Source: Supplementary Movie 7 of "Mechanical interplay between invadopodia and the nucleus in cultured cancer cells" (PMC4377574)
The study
The authors use light and electron microscopy of cultured A375 human metastatic melanoma cells to study invadopodia, actin-rich membrane protrusions that adhere to and degrade the extracellular matrix, and how their actin cores relate to other parts of the cell, including the nucleus.

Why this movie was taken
It follows actin and the nuclear lamina in live cells while microtubules are disrupted. Cells on gelatin-coated coverslips express LifeAct-Cherry (red, actin filaments; invadopodia cores are dot-like actin structures) and lamin B1-GFP (green, nuclear lamina). Actin is imaged by standard epi-fluorescence. Lamin is imaged by TIRF, which lights only a thin layer next to the glass, so lamina lying further from the glass looks dark. Both channels are overlaid in a single panel. One frame every 2 min for about 3 h; the printed clock (h:min, shown twice) runs from 00:00 to 02:54. Nocodazole (10 µM, a microtubule inhibitor) was added after 6 min. No scale bar is printed.

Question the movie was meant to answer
After nocodazole is added, do the actin structures and the lamin signal change, and if so how, where and when relative to each other?

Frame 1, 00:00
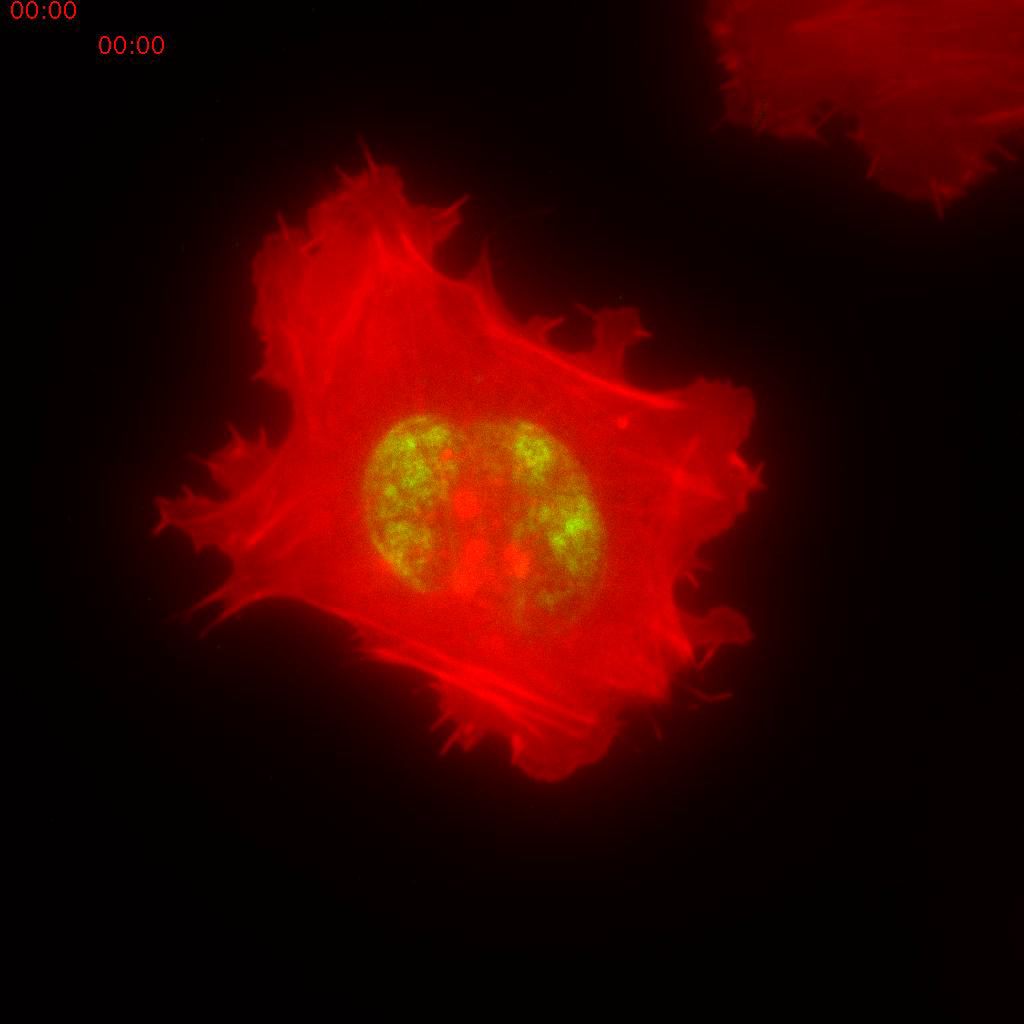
This melanoma cell is gripping the gelatin while its nucleus presses unevenly toward the substrate. Invadopodia are built on actin cores that push against the matrix and deliver proteases to it. In other cells, microtubules help supply and lengthen such protrusions, and they also restrain contractility: their loss releases GEF-H1, which activates RhoA and myosin II. Nocodazole, still 6 min away, will therefore test whether intact microtubules maintain the actin cores and the nucleus's position above them.

For now the cell is well spread and under tension. LifeAct marks thick bundles along its concave edges, probably contractile and anchored at adhesions, along with ruffled lobes and thin spikes at the margin. Beneath or within the nuclear outline, several rounded actin spots cluster in a central band. Lamin B1 is bright in two patches flanking this band and weak within it, so the lower lamina probably lies close to the glass on both sides and is raised between them. Invadopodia cores indenting the nucleus would explain this match, but one frame cannot show that they push. Epi-fluorescence does not fix the spots' depth, so some could be LifeAct signal inside the nucleus, and a lobed nucleus could also leave a lamin-poor centre.

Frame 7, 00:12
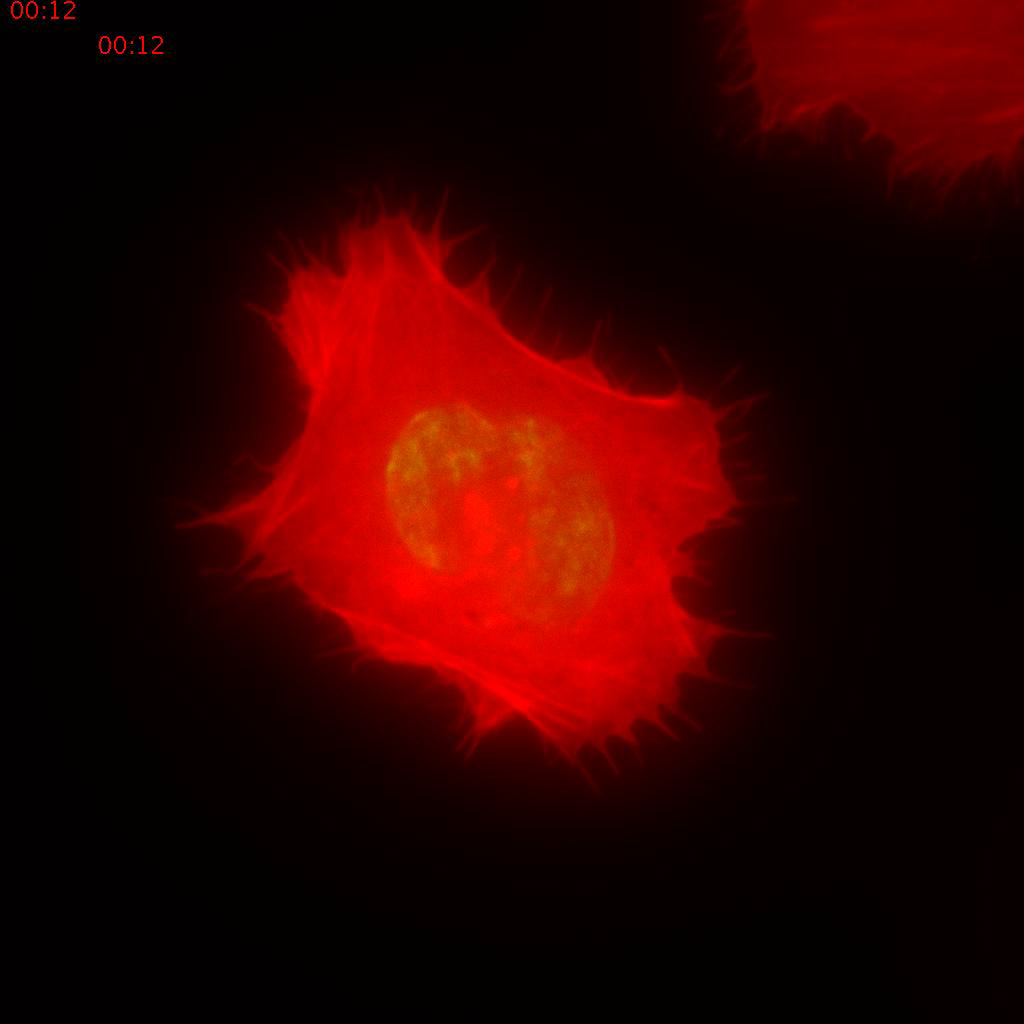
Within six minutes of nocodazole, the melanoma cell is contracting. At 00:06 its lobes were still being remodelled, some shrinking as others advanced, with the spread area unchanged. By 00:12 that area is about 14% smaller, leaving a narrower body edged with thin spikes, probably retraction fibres still stuck to the gelatin. The neighbouring cell, whose margin was advancing until 00:06, retreats and turns spiky too, which favours a shared drug response. This fits microtubule loss releasing GEF-H1 to activate RhoA and myosin II, though neither is imaged; in breast cancer cells nocodazole activates RhoA, and inhibiting its effector ROCK prevents the contraction (PMC7399486). The brighter LifeAct haze suggests the body is thickening, but focus drifted at 00:08 to 00:10.

The actin cores beneath the nucleus stayed prominent through 00:06. By 00:12 the elongated lower cluster and the core to its right have largely gone, while the upper large core persists; blur alone would have weakened them more evenly. Lamin B1 reaches further into the upper part of the central gap, but over the shrunken lower cores it stays as dim as before the drug, so there core loss appears to come first. The overall lamin dimming is not a drug effect: nearly all of it occurred in one step by 00:02, more like a change in exposure or illumination than bleaching.

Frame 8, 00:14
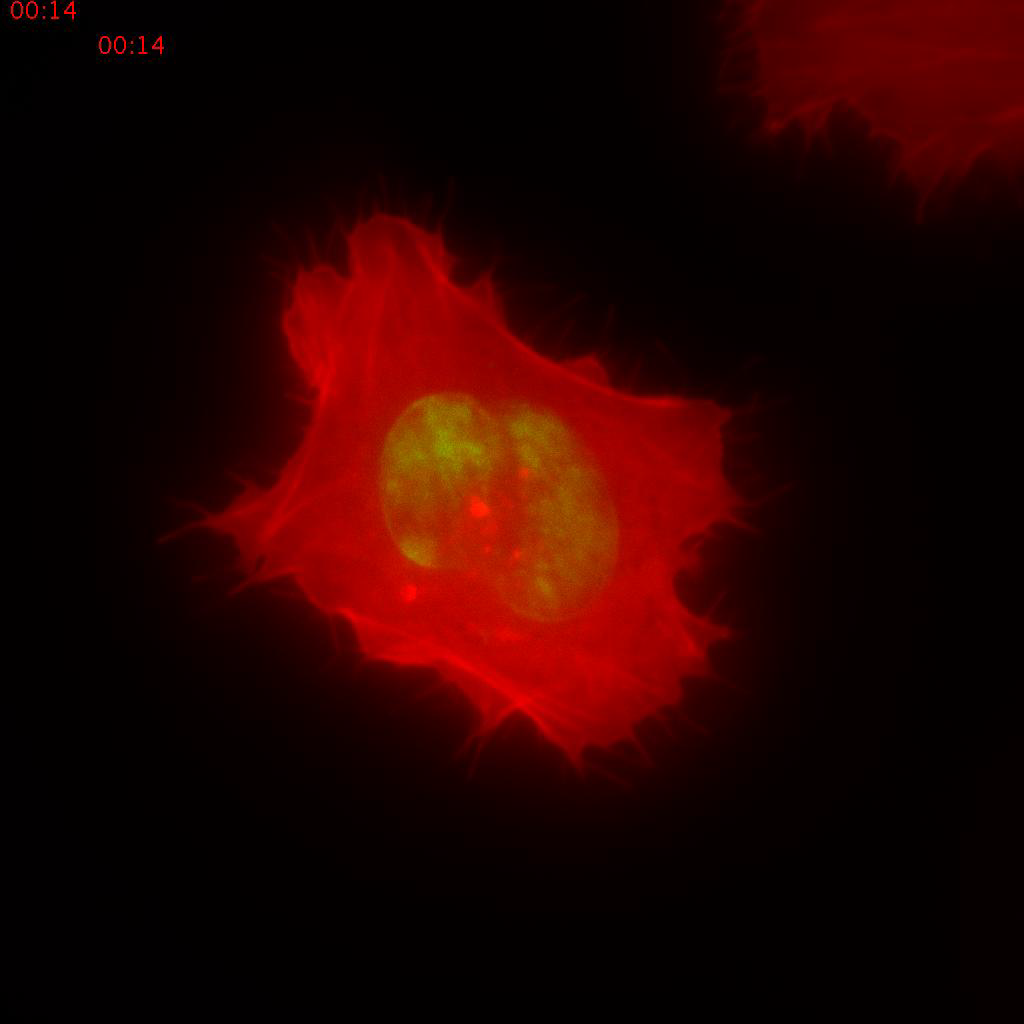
The nucleus is probably settling toward the gelatin, while the cell's fast contraction has paused: the outline barely moves in these two minutes. Lamin B1 now fills much of the upper left lobe that was patchy at 00:12, and the right lobe spreads toward the midline, leaving a narrow cleft between them. This uneven gain suggests lamina entering the TIRF layer. A focus change, hinted at by crisper cores and less LifeAct haze, could explain some of the overall gain.

With the view sharper, the core loss seen at 00:12 is confirmed as real and selective. The lower cluster has broken down to small dots and the core on its right to a speck, together about a tenth of their strength at 00:06, whereas the large upper core keeps nearly all of its own. A small core to its upper right and one just outside the nucleus are also distinct. Eight minutes of nocodazole thus suffice for most of the disassembly. Lost microtubule supply could be the cause, or excess RhoA activity, since invadopodia in other melanoma cells need RhoA restrained to mature (PMC5342596). Over the lost cores lamin has barely risen yet, so the cores went before the lamina arrived. That order fits cores propping up the envelope, though contraction pressing the nucleus down is an alternative, and the cleft may be a nuclear fold.

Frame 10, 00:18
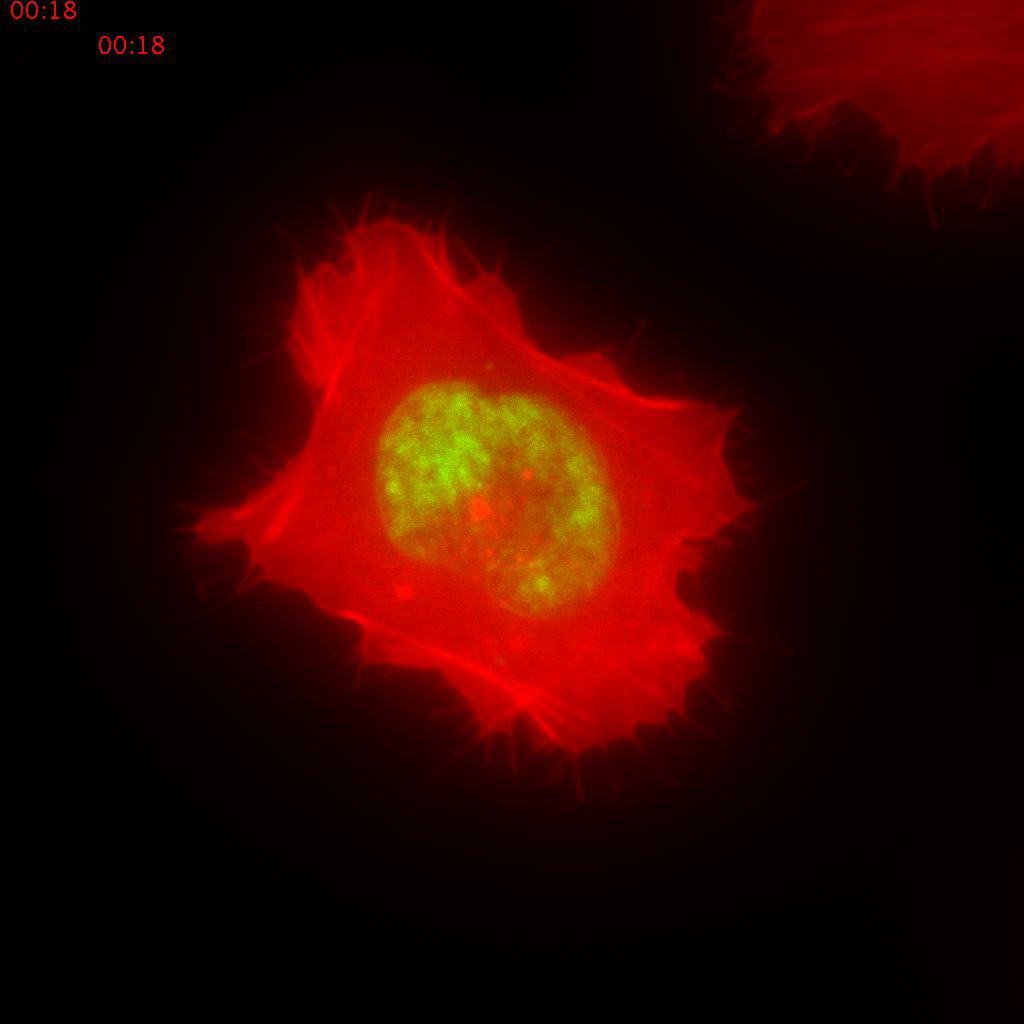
The nucleus probably continues settling toward the gelatin, now also over the places where cores disassembled, while the large core persists. Lamin B1 brightens mostly by 00:16, especially in the upper left lobe, and by 00:18 it bridges the upper cleft, joining the two lobes. Lamina in that cleft was therefore probably just beyond the TIRF layer, which weakens my earlier idea of a lamin-poor centre, although a notch at the top still fits a shallow fold. A focus or illumination change could add to the overall gain but does not easily explain why the bright lower left tip fades as its neighbours brighten; the nucleus may be tilting, or sliding slightly toward its upper end, as its outline does.

Over the former lower cores lamin roughly doubles, a few minutes after those cores collapsed and somewhat faster than in the lobes beside them. It doubles near the surviving large core as well, so the descent is not confined to sites of core loss and contraction pressing the nucleus down remains plausible. The large core, the smaller one to its upper right and a few faint dots remain, while the speck on the right is fading. The cell outline barely changes.

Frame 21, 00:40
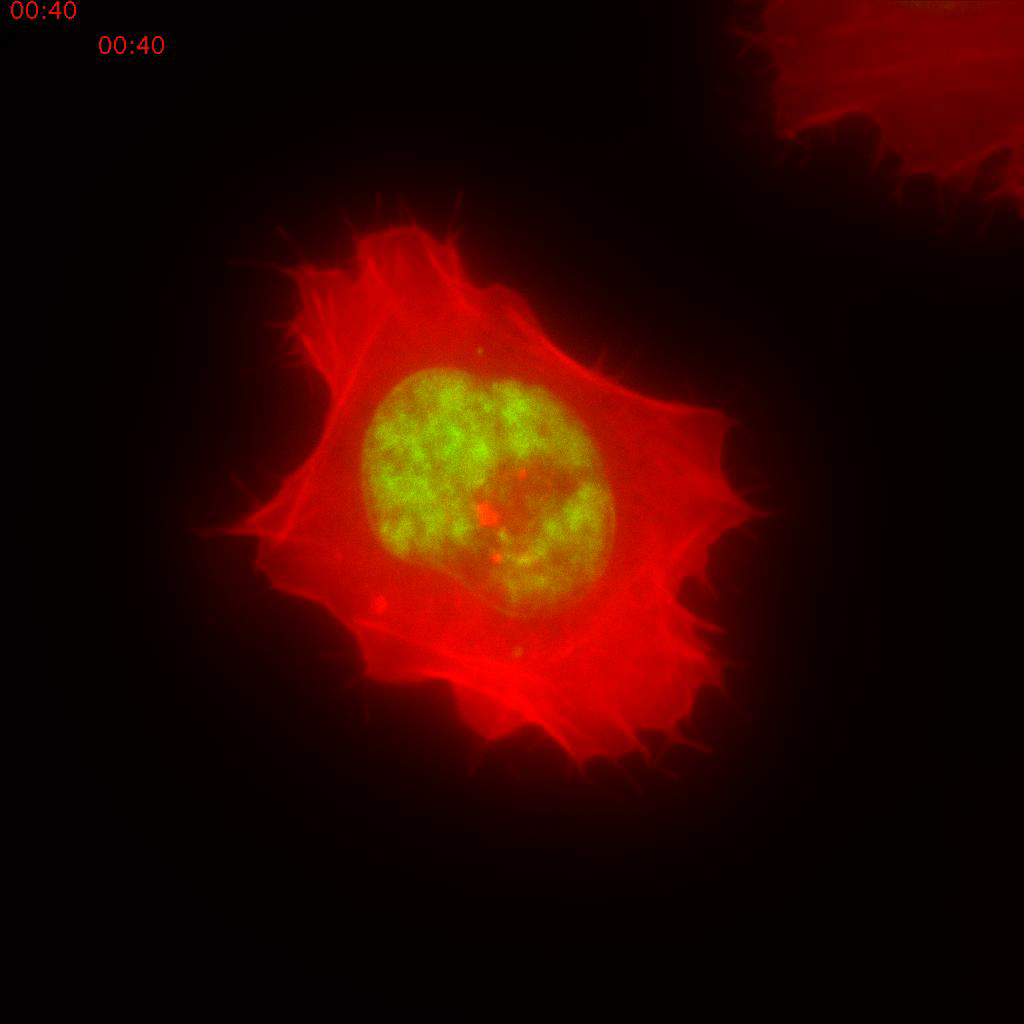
The nucleus probably keeps settling around the surviving actin cores, with its lower lamina still held off the glass beside them. Lamin B1 fills the lower left by about 00:28, so the fading there that I read as tilt at 00:18 was temporary. It then advances below the large core, narrowing the broad dim zone to a pocket. In the right lobe the lamina does the opposite: from about 00:24 to 00:26 a dim channel opens from the pocket toward the nuclear margin and persists. A focus change would not easily cause gain and loss side by side, so the lamina is probably buckling or lifting locally. A faint LifeAct speck lies near the channel's outer end at 00:24 only, and no lasting core forms along it, so cores alone do not explain it.

The large core and its small upper right neighbour persist. One below, probably a remnant of the lower cluster, becomes more distinct while the faintest dots disappear. These cores therefore outlast 34 minutes in nocodazole, and lamina descent does not require their complete loss. The cell margin remodels only modestly, so rapid contraction has given way to slower nuclear change.

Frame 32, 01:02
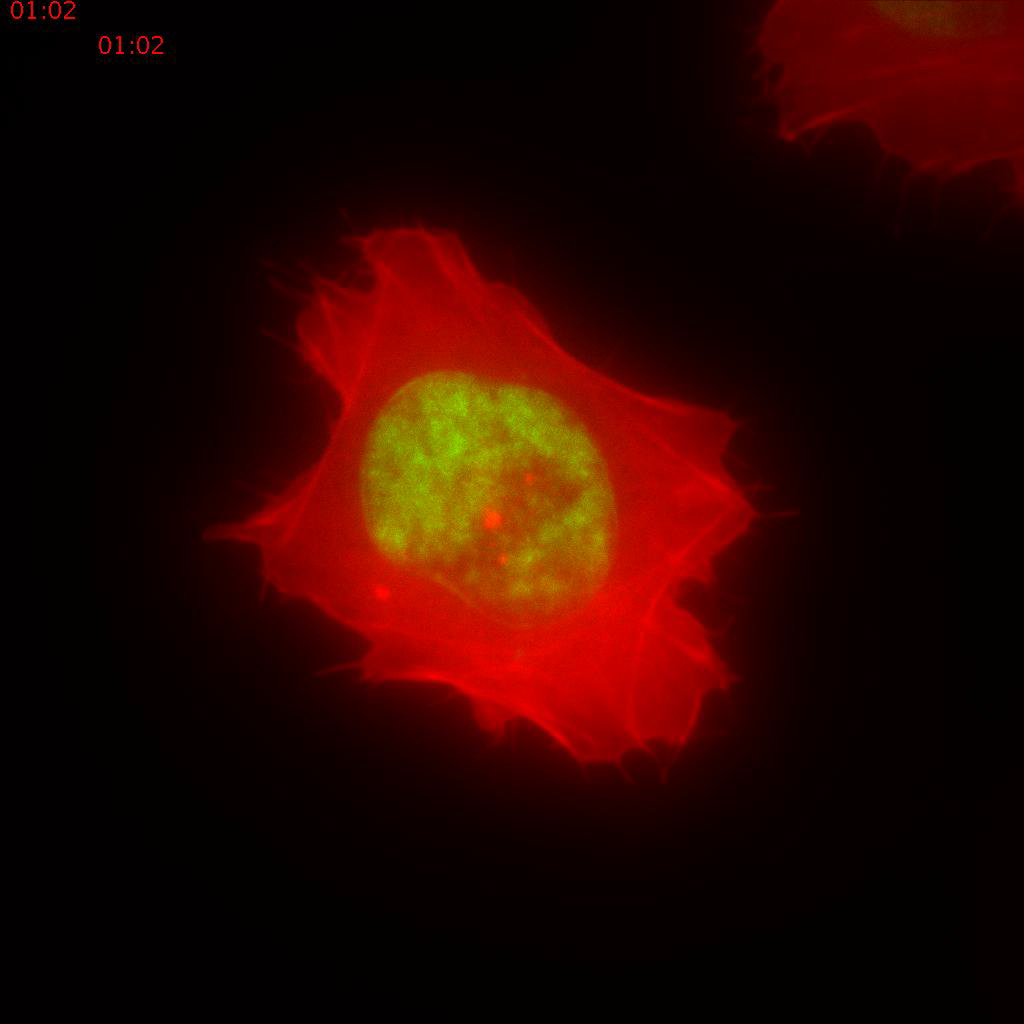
The nucleus is probably still resting around long-lived actin cores, while the lifted part of its lamina partly relaxes. The large core, its small upper right neighbour and the one below all survive to 01:02, nearly an hour into nocodazole, although the large one becomes rounder and more compact. Intact microtubules therefore seem unnecessary for keeping these cores, but any slow actin turnover inside them is not resolved.

Lamin B1 still leaves a pocket beside the large core. The channel to the right nuclear margin remains open through most of the interval, then by 01:02 lamin bridges its outer end. The local lifting I described at 00:40 was thus at least partly reversible, and it changed without an obvious change in nearby cores. Slow overall lamin dimming fits bleaching better than nuclear ascent.

The cell margin keeps remodelling, with shallow retraction along the lower left. The neighbour's lamin becomes clearer at the field edge, so its nucleus may be descending too or simply moving into view.

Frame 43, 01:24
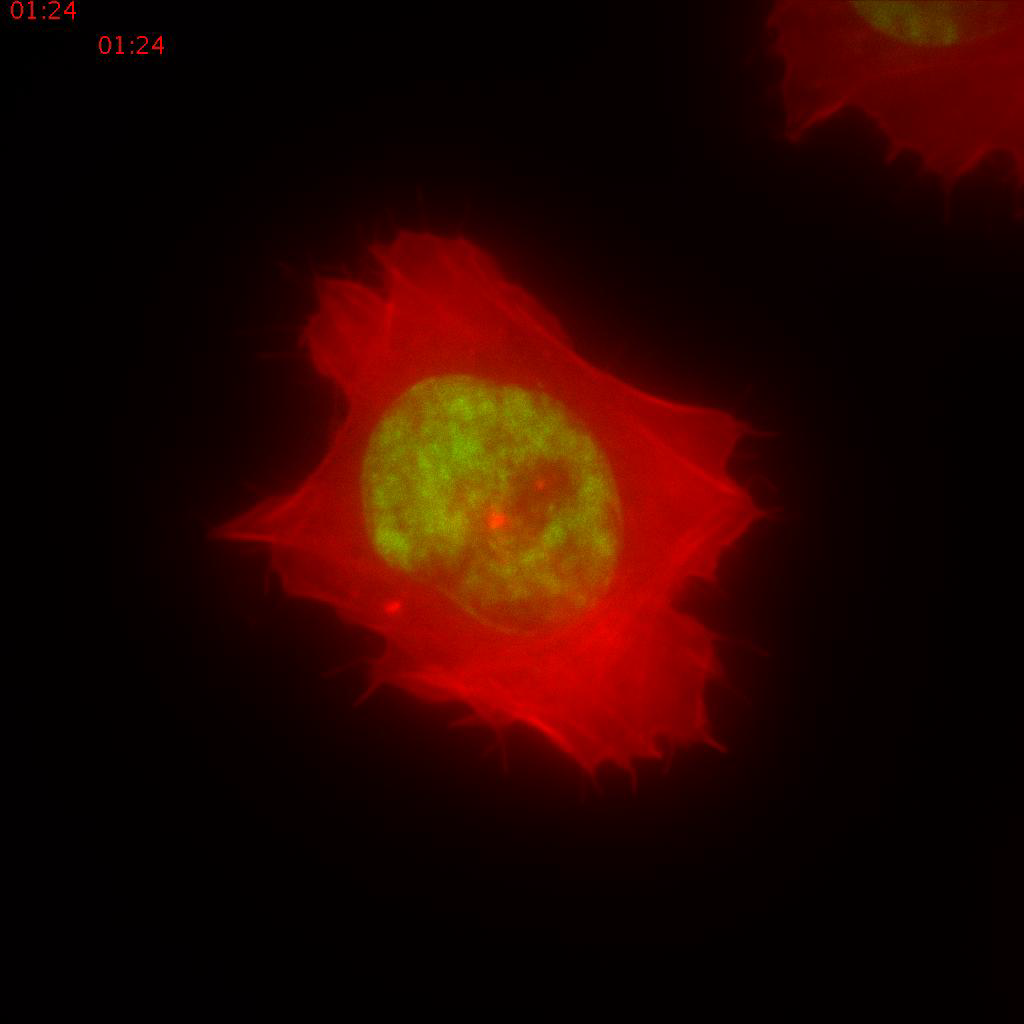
The nucleus probably settles a little further around actin cores that fluctuate without disappearing. The small core below the large one weakens sharply from 01:10 to 01:14 but keeps its place: it is faint at 01:18, clearer again at 01:20 to 01:22, and barely distinguishable at 01:24. Such flicker over minutes fits continuing actin turnover within one core, although small focus shifts could add to it. Lamin B1 around it remains patchy through about 01:22, then by 01:24 fills the zone, rising from roughly four fifths of the nuclear average to level with it. The core was still visible two minutes earlier, so this gain does not follow a lasting core loss, and the core is not shown to have been propping up the envelope; a change in contractile load could lower the lamina instead.

The large core persists with little change, with lamin now close around it. The upper right core survives inside a shrinking, rounder pocket now closed off from the nuclear margin, so the former channel has largely settled. The core outside the nucleus also survives. The cores that came through the first minutes of the drug are thus still present 78 minutes after it was added.

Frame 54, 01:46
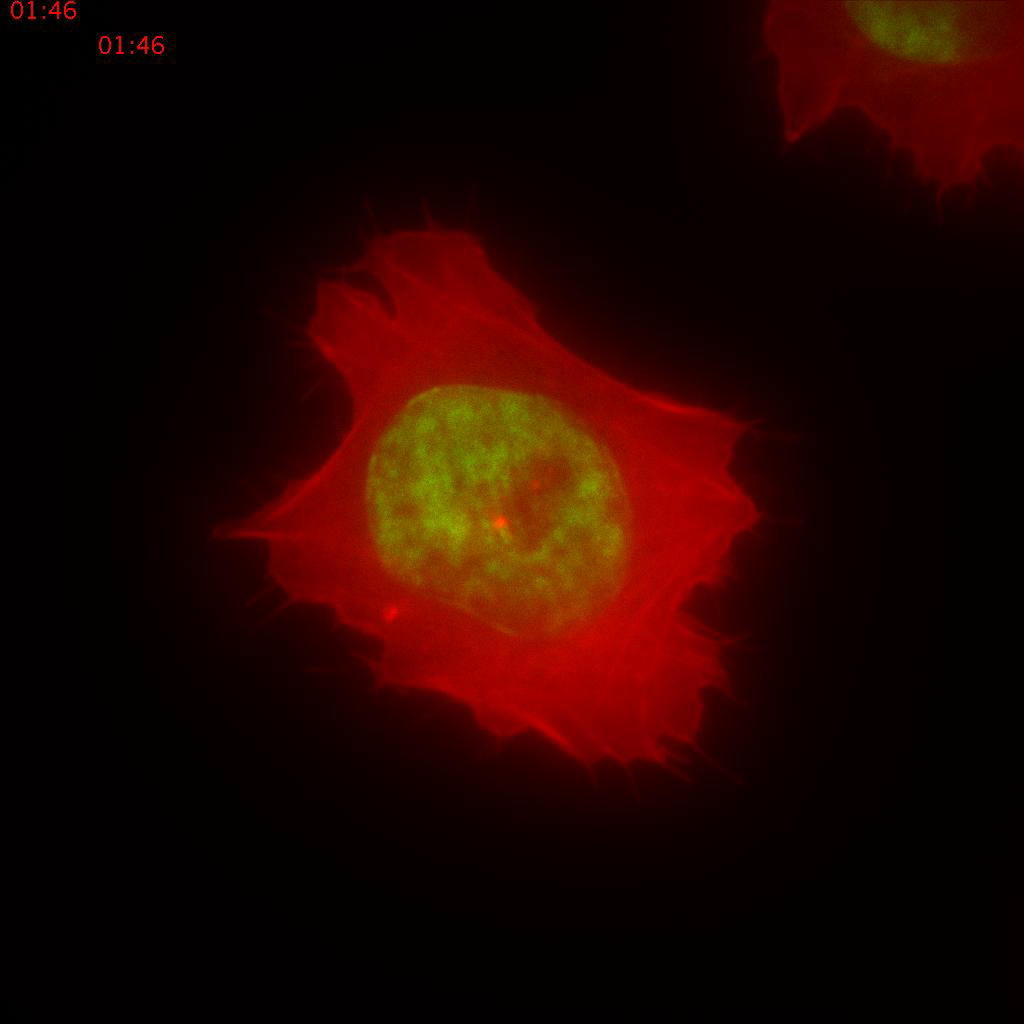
The cell still renews actin in at least one core long after nocodazole, and the lower lamina keeps rearranging around the cores. The small core below the large one goes on flickering at the same site: it is clear at 01:26 to 01:28, weak at 01:32 to 01:34, brightest at 01:36 to 01:38, fading by 01:40 and not distinguishable at 01:44 to 01:46. This favours ordinary turnover of a standing core over permanent drug-induced loss, although focus could contribute to so small a spot. Lamin B1 shows no matching dip while it is brightest and no clear rise as it fades, so a small core need not lift the envelope measurably.

The large core persists, becoming smaller but standing out more strongly from its surroundings, and its upper right neighbour changes little. Yet the lamin-poor pocket beside them widens downward past the large core instead of closing, so the settling I described at 01:24 was partly reversible and core size alone does not set lamina height. Meanwhile lamin fills the notch along the lower left nuclear margin, mostly from 01:36 on, smoothing the outline. The nucleus is probably rounding out and redistributing its contact, perhaps under changing cortical tension.

